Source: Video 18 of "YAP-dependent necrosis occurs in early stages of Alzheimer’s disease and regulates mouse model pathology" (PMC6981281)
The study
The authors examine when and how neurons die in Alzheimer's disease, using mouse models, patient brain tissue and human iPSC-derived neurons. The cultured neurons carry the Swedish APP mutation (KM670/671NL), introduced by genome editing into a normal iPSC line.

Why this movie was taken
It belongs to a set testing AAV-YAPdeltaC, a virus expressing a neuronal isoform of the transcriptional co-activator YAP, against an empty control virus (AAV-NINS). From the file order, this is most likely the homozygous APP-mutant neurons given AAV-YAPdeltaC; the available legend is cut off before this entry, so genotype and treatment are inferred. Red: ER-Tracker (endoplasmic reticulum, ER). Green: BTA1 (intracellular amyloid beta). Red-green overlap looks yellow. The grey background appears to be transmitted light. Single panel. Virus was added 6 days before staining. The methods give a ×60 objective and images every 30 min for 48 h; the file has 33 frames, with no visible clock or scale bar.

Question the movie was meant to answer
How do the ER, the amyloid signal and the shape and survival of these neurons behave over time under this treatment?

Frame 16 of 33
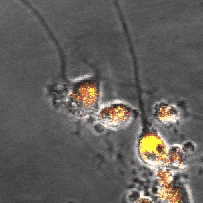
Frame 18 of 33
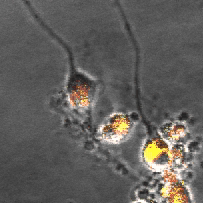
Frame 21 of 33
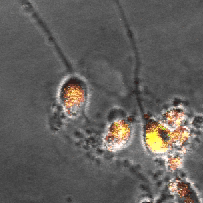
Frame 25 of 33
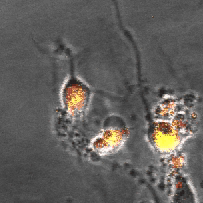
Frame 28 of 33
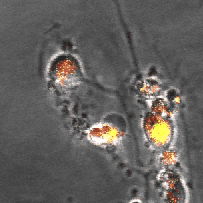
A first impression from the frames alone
The unlabelled pocket and the saturated core turn in one consistent direction through well over half a turn. Seen: the pocket lies at the lower or lower-right side in frames 15-18, at the right in 19-20, upper right in 21-24, top in 25, upper left in 26-29 (partly veiled), and lower left in 31. The saturated core stays roughly opposite: left, bottom, lower right, then upper right. Until about frame 25 the long process still meets the top of the cell, so the contents appear to turn relative to the neurite base. Known: nuclei can rotate through dynein/kinesin and actomyosin torque. Inference: this is directional rotation of nucleus and ER together in a rounded neuron, joined later by rolling of the whole cell. The earlier notes described only the lower-to-upper part.

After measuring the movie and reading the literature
Dark pocket and amyloid mass turn in neurons
In one cultured Alzheimer's-mutant neuron a dark pocket, possibly the nucleus, and the bright amyloid-rich mass beside it turn by at least a third of a turn, more than the cell's own neurite and attached debris do, but no nuclear label shows what is turning.

What is missing comes first. This movie has no nuclear or membrane label and no z-stack, so it cannot show whether a nucleus spins, an ER mass orbits it, or a rounded cell rolls. Motors were not tested. The supplement also identifies Movie 18 as homozygous neurons with the empty AAV-NINS control, not AAV-YAPdeltaC.

What is seen in this one cell is a dark pocket beside a saturated ER/BTA1 core whose bearing rises from 322 to 453 degrees over frames 17-25, and probably to 522 by frame 29. The pocket was chosen by eye among candidates. Frames 9-13 and 16 show two pockets; including frame 16 adds a 13 degree backward step; frames 26-27 give no usable value; and after frame 29 the cell cannot be told from a similar one. The claimed turn to 'lower left in 31' is dropped.

The neurite base moves 34 degrees and debris 45-60 degrees in the same direction over frames 17-25. The pocket exceeds the neurite base by 97 degrees (+/- 18 on assumed errors) and the debris by 71-86. This favours some internal turning, with whole-cell re-orientation from the start; a tilted roll is not excluded.

Two of three other measured cells change bearing similarly. In Movie 9 (homozygous, untreated) the angle rises 182 degrees over 14 frames, while neurites look fixed by eye. However, the core merges with an overlapping cell, and the angle falls back in frames 15-16. In Movie 15 (homozygous, YAPdeltaC) the mass moves round a nucleolus-bearing nucleus by about 310 degrees by frame 16, in the opposite direction and with reversals; several later frames are unmarked. Movie 17 (heterozygous, NINS) shifts 45 degrees and then holds nearly still, before a late jump that I attribute to core break-up. So 3 of 4 cells turn by over 130 degrees, with no common direction, and only 1 of 4 was measured against landmarks. Nothing follows about genotype, treatment or death. Movie 4, with labelled nuclei, was viewed but not tracked.

I put internal turning of perinuclear contents, with partial whole-cell rotation, at about 60%. That the pocket is the nucleus is an analogy with Movie 15.

Fig. 10g, the only figure citing this movie, crops it on a ballooning neighbour, and the searched text does not mention turning. Nuclear rotation is already reported in granule neurons with a Nesprin-2 and kinesin-1 basis, and joint nuclear and cytoplasmic rotation in epithelial cells. This is at most another example. Its practical value is a caution: a shift in where the BTA1 mass sits, at 30 min sampling, may reflect turning rather than redistribution.

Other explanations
(a) Whole-cell rolling, possibly about a tilted axis, with the neurite overlapping: about 25%. For: neurite base +34, debris +45 to +60 deg the same way; cell is rounded and moving; a tilted roll could make features at different heights turn at different apparent rates. Against: pocket excess of 71-97 deg; neurites look fixed in Movie 9.
(b) Different vacuoles or gaps in succession: about 10%. For: two pockets in f9-13 and f16; f23 small; veiled f26-28. Against: single, smoothly moving pocket f17-25.
(c) ER/amyloid mass orbiting a nucleus that does not spin: not separable from nuclear rotation; included in the main 60%, and Movie 15 fits it equally well.
(d) Other, including drift, hand-marking or tracker-choice error: about 5%. For: hand-chosen candidates. Against: no repeated frames, and turn visible directly.
(e) Disease- or death-specific event: not testable with 4 cells; the largest turn is in the YAPdeltaC-treated cell of Movie 15.

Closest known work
Nearest opened: PMC11310688 (passages). Mouse cerebellar granule neurons: kinesin-1 generates nuclear rotation (citing Wu et al. 2018) and Nesprin-2 mutants rotate less. Same: turning of a neuronal nucleus in culture. Differs: migrating neurons, rotation quantified, mechanism tested. Left as new: at most an unlabelled example in APP-mutant human neurons with an amyloid/ER mass beside the pocket.
PMC7080992 (passages): review; the nucleus rotates frequently in migrating granule cells, attributed to motor forces on the envelope.
PMC12387757 (abstract passage): isolated epithelial cells; nucleus and cytoplasm rotate together clockwise, driven by dorsal actomyosin. Differs: cell type, consistent handedness.
PMC6237597 (abstract in search only): nuclear rotation in Caco-2.
Wu et al. 2018 itself and older work on neuronal nuclear rotation were not found in the searches and are leads only. Search 33 showed no title or abstract on rotation in APP-mutant iPSC neurons.

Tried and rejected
Extending to f31 (identity lost). Starting before f17 (two pockets). One fixed direction as a property of these neurons (Movie 15 goes the other way and reverses). A death, genotype or treatment link (4 cells, one per movie). Movie 17 as a clean negative (pocket search failed after f3; replacement measure jumps at f14-16). Main-movie registration (unstable). Not done: tracking the labelled nuclei of Movie 4, measuring Movie 9 neurites, unbiased blind pocket selection; no tool calls remained.

